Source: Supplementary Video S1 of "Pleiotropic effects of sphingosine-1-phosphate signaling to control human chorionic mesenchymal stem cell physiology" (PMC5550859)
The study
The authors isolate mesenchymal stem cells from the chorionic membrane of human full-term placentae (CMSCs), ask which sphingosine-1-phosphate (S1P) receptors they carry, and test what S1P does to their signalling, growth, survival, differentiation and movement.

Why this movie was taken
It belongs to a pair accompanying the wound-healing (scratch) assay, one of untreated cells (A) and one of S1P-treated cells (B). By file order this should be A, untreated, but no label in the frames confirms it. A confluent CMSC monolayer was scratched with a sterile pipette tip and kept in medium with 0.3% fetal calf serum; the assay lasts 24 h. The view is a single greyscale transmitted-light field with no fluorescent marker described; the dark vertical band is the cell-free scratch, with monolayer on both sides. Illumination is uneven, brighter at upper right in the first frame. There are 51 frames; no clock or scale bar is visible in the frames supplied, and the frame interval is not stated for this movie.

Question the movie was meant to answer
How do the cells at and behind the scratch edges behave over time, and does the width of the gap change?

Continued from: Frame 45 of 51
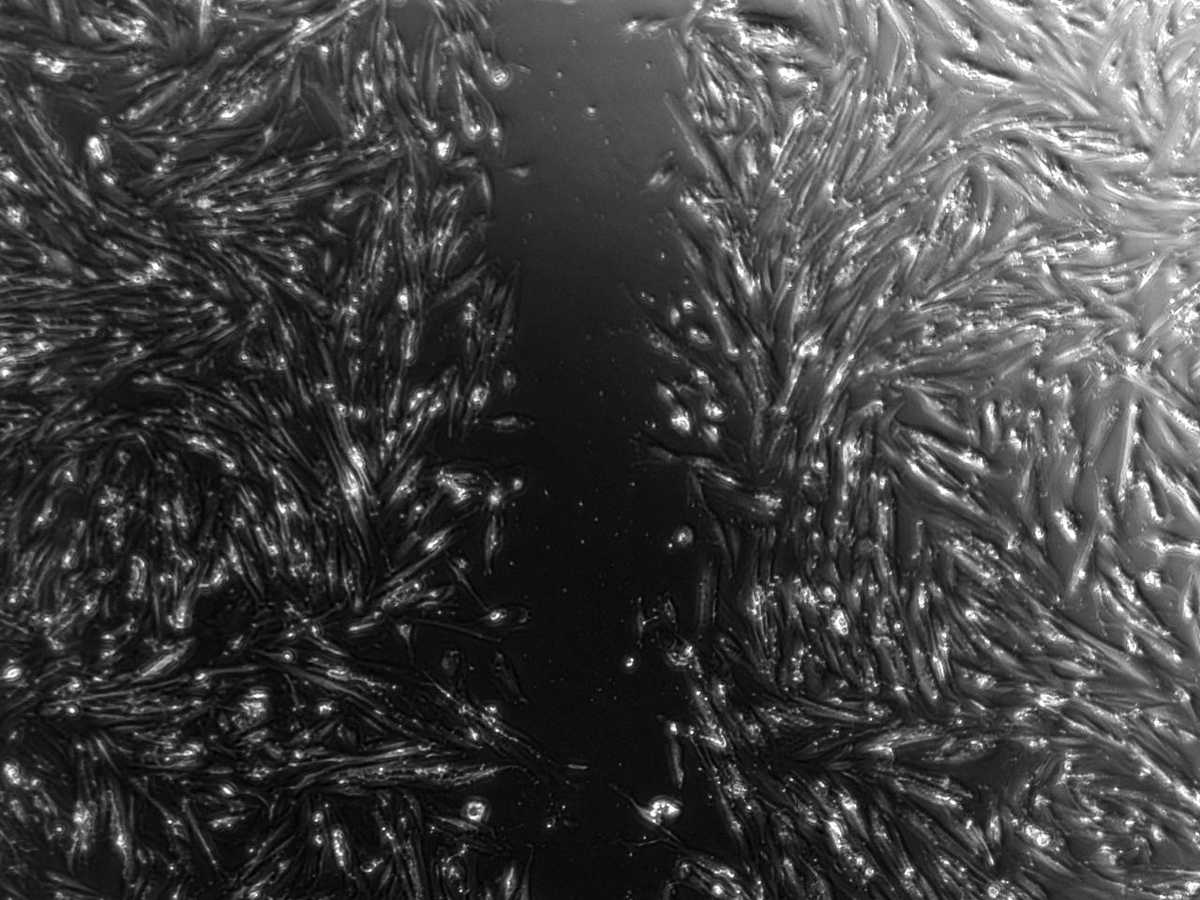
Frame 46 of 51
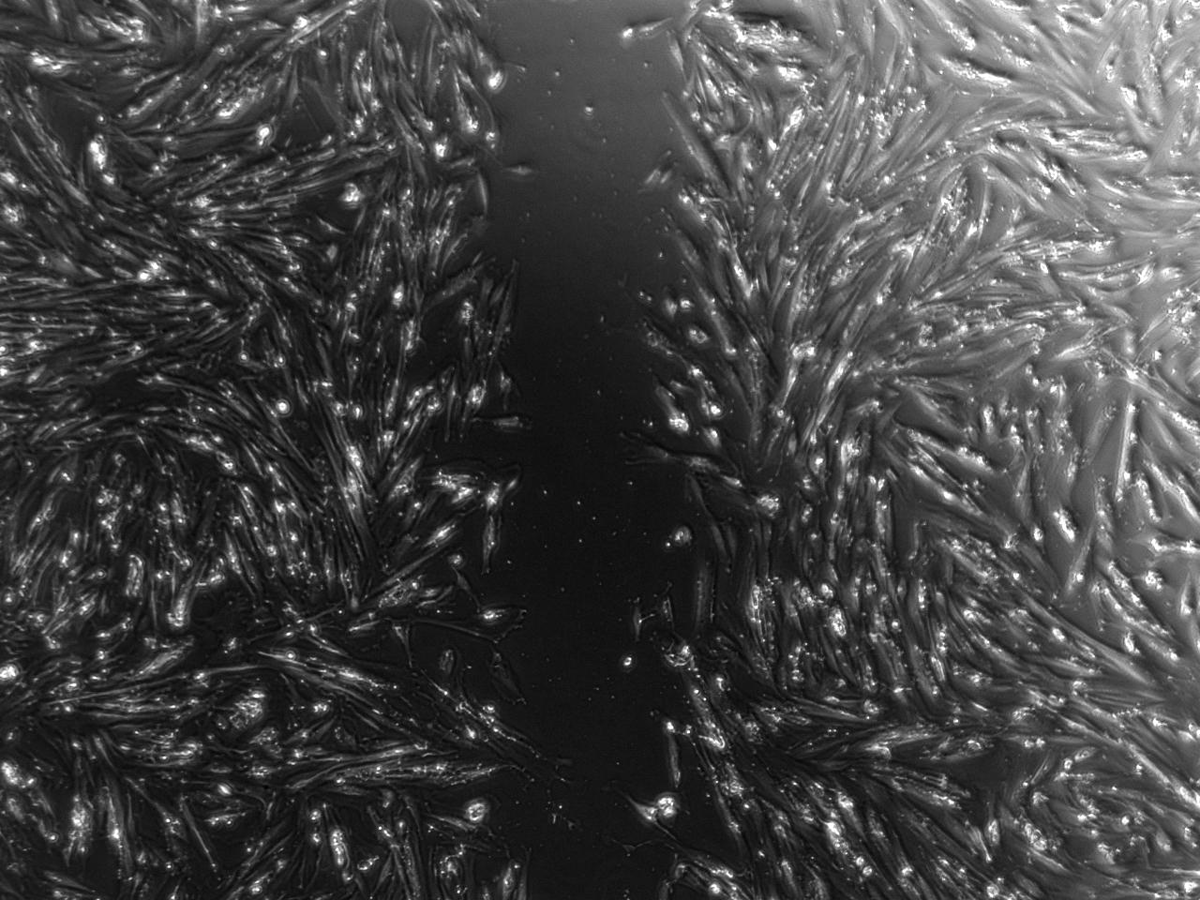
The edge CMSCs are still trading extension for retraction, so the deep reach of the last frames is not clearly consolidated. Low on the failed pioneer's margin, the fine process has lost its bright tip and ends in a dim, broader patch farther from the opposite cell. Its newest adhesions may have failed before actomyosin could draw the body forward, although a thin tip flattening out of contrast would look similar. Facing it, the round and wedge-shaped bodies are now more distinct, as expected of two daughters: one stays round while the other flattens behind its process, which has gained little if any ground. The two sides remain apart.

Higher on that second margin, a spindle now pushes a slender process farther into the gap. The neighbouring cluster of rounded cells is loosening: some bodies lengthen and one moves off, so they are starting to re-spread, whether or not they are daughters.

Deep in the pioneer's sheet, a smooth round cell newly stands out within an arching bundle, from mitotic entry or loosened adhesion, while a granular, lobed body persists nearby. The bundles hold, and the gap is essentially no narrower over this single interval.

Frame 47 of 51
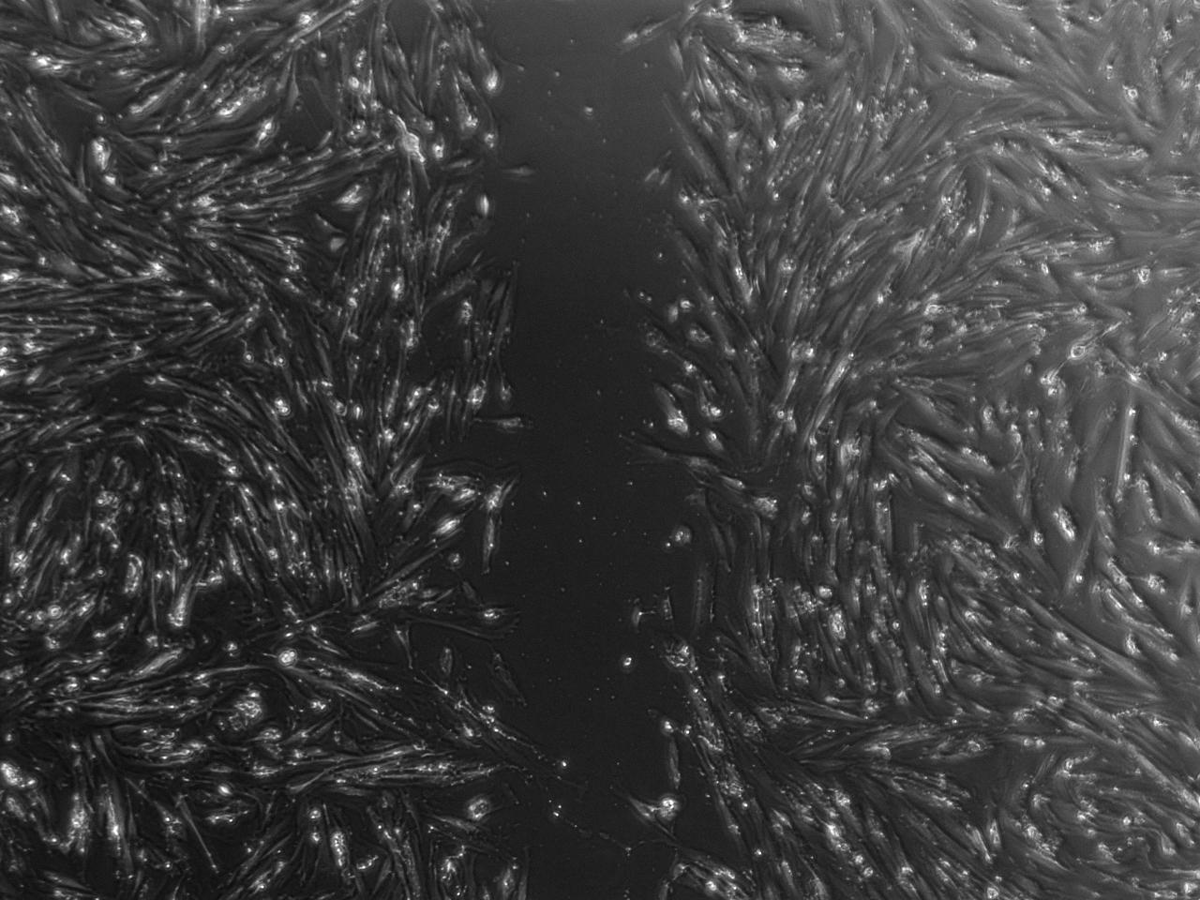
The edge CMSCs are still probing the gap with very thin extensions while most of their bodies stay behind. Low on the failed pioneer's margin, the fine process shows a bright tip again near its previous end, so it may only have flattened out of contrast. Just below, a beaded thread now spans much of the gap, and its far end reaches the tip of a fine process from the opposite margin. The two at least come very close; whether their membranes touch cannot be told, and the thread could be a drawn-out process or membrane left by retraction. Above this, the wedge-shaped member of the probable daughter pair keeps its process without gaining ground, beside its rounder partner.

Deep in the opposite sheet, a cell now has a round, refractile body with fine threads at both ends, where a spindle lay before. It has probably contracted its cortex while retraction fibres kept hold of the substrate, as in mitotic rounding or loss of adhesion. In the pioneer's sheet, one round cell has begun flattening while another rounds elsewhere. The bundles hold, and the gap is essentially no narrower over this interval.

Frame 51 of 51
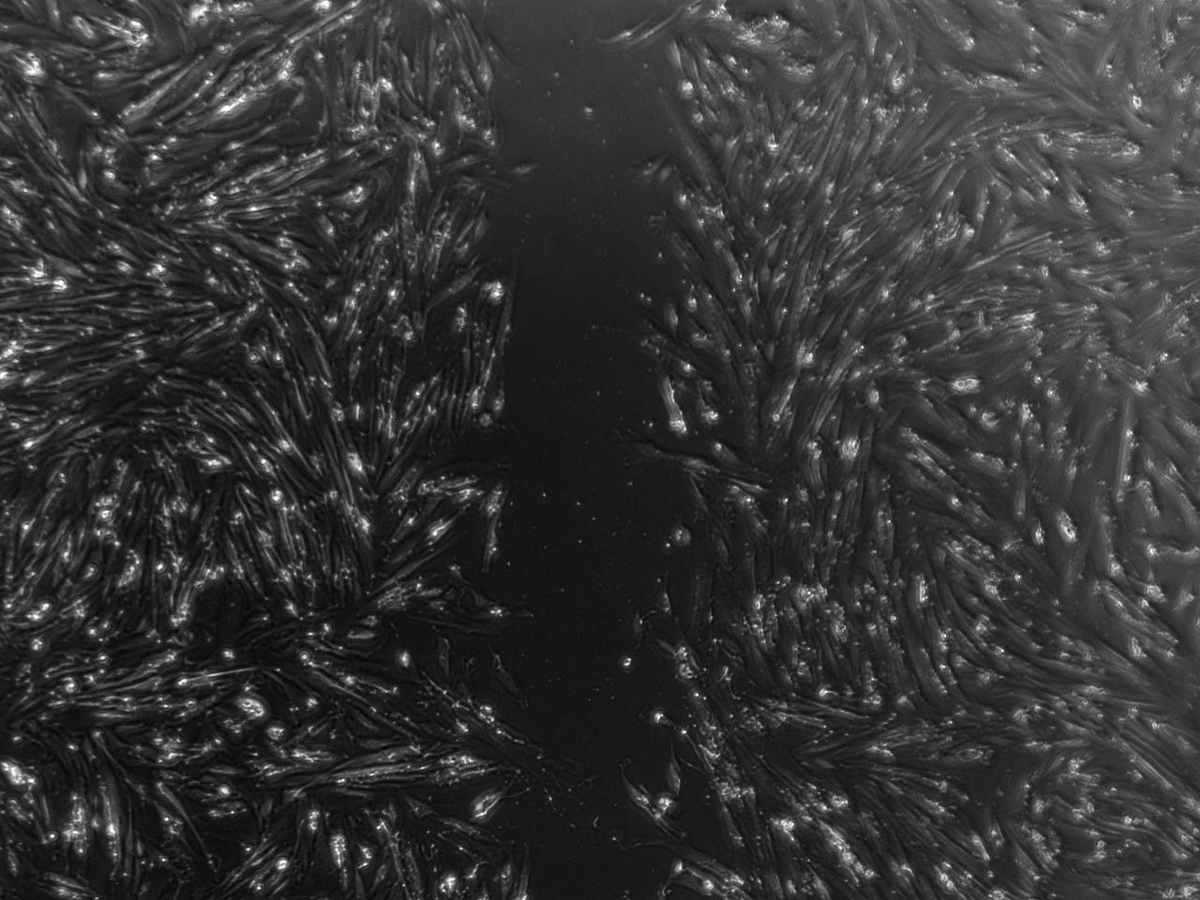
The CMSC sheet ends the movie still cycling through individual shape changes, with the wound open. Deep in the sheet opposite the failed pioneer, a spindle draws into a tapered body with a trailing fibre, becomes a smooth ring, then lengthens into a bright, slightly lobed oval: cortical rounding, then what looks like anaphase elongation and perhaps furrowing. It repeats the start of the divisions inferred nearer the edges, but two separate daughters are not yet visible. Nearby, the round cell with threads at both ends turned irregular and then merged into its bundle, which makes lasting loss of adhesion less likely.

At the wound, the wedge-shaped member of the low pair has spread into a slender spindle pointing into the gap, while its partner stays compact. The opposing fine processes persist, branching at their tips. The beaded thread has broken into separate beads, and the lower process it met still ends close to the nearest of them, so no lasting bridge is evident. At the far end of that margin, one spindle has carried its body well beyond the old edge and extends a long leading process. Such whole-body moves are few. The gap is modestly narrower than at the start, and protrusion without sustained traction and rear release probably explains why it is not more so.

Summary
CMSCs migrate as loosely coupled mesenchymal cells: an edge cell extends, grips, contracts and must then release its rear. Losing neighbours at a scratch normally triggers this, probably through Rac-driven protrusion and Rho/myosin contraction, though neither was imaged.

The margins held through frame 6. A pioneer sent a process out by frame 9, then slowly carried its body into the gap until about frame 21, by roughly a sixth of the gap's width. It slipped back slightly and collapsed abruptly at frame 26. Activity then spread to other edge cells, including a fan of spindles on the opposite margin (frames 25–38). Thin processes made the deepest reach at frames 45–47, when a beaded thread met or nearly met a process from the other side. By frame 51 several cells lay beyond the original edges, but the wound was open.

Some cells divided despite low serum. The clearest case lies beside a bare patch at the wound edge: a spindle rounds at frame 5, is two bodies at frames 6–7, and leaves two separate spread cells to the end. Similar sequences follow behind the fan (frames 32–38) and low on that margin (frames 35–51).

If 51 frames cover the 24 h assay, each interval is about half an hour; this is unconfirmed.

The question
Edge cells advance individually, with frequent reversals. Cells behind mostly stay in aligned bundles: from frame 17 to 46 their net drift toward the gap is only a few per cent of its width, so there is no collective streaming.

The gap narrows slowly, by nearly a tenth by frame 17 and a fifth to a quarter by frames 45–51. Frames 4–13 are too dim for a reliable width. Specks in the gap stay put, so this is not field drift.

In the partner movie, measured the same way, the gap loses roughly two-thirds of its width, with many whole cells crossing and, on one side, a drift of the sheet toward the wound. If file order is right, the S1P-treated field closes faster. That is one field each, with different starting widths and no labels in the frames, so it shows no S1P effect by itself. Without a scale no absolute speed can be given.

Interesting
The pioneer shows that protrusion is not the only limit. Its body advanced for about eight intervals with a thread still tied to the old margin, then sprang back along that line. Weak front adhesion or slow rear release may limit closure. I am confident of the advance and recoil, unsure of the cause. Image paxillin and F-actin live, and vary fibronectin coating or Rho-kinase inhibition; in human bone-marrow MSCs, blocking ROCK increases S1P-induced migration, and S1PR2 restrains it through Rho (PMC4132341).

Division seems to contribute cells at the wound itself. At the bare patch, one daughter settled on the margin and spread there. Confidence is high for that division, moderate for the others, and low for the many deep cells that round and re-flatten. A histone reporter, EdU and a caspase dye would separate division from injury; a mitotic inhibitor would show how much closure depends on it.

Where spindles fanned into the gap, the bundles behind already ran obliquely toward it, so existing alignment may guide where cells enter. This is a low-confidence guess. Map cell orientation before wounding and compare it with later local advance, or scratch patterned sheets parallel and perpendicular to their alignment.

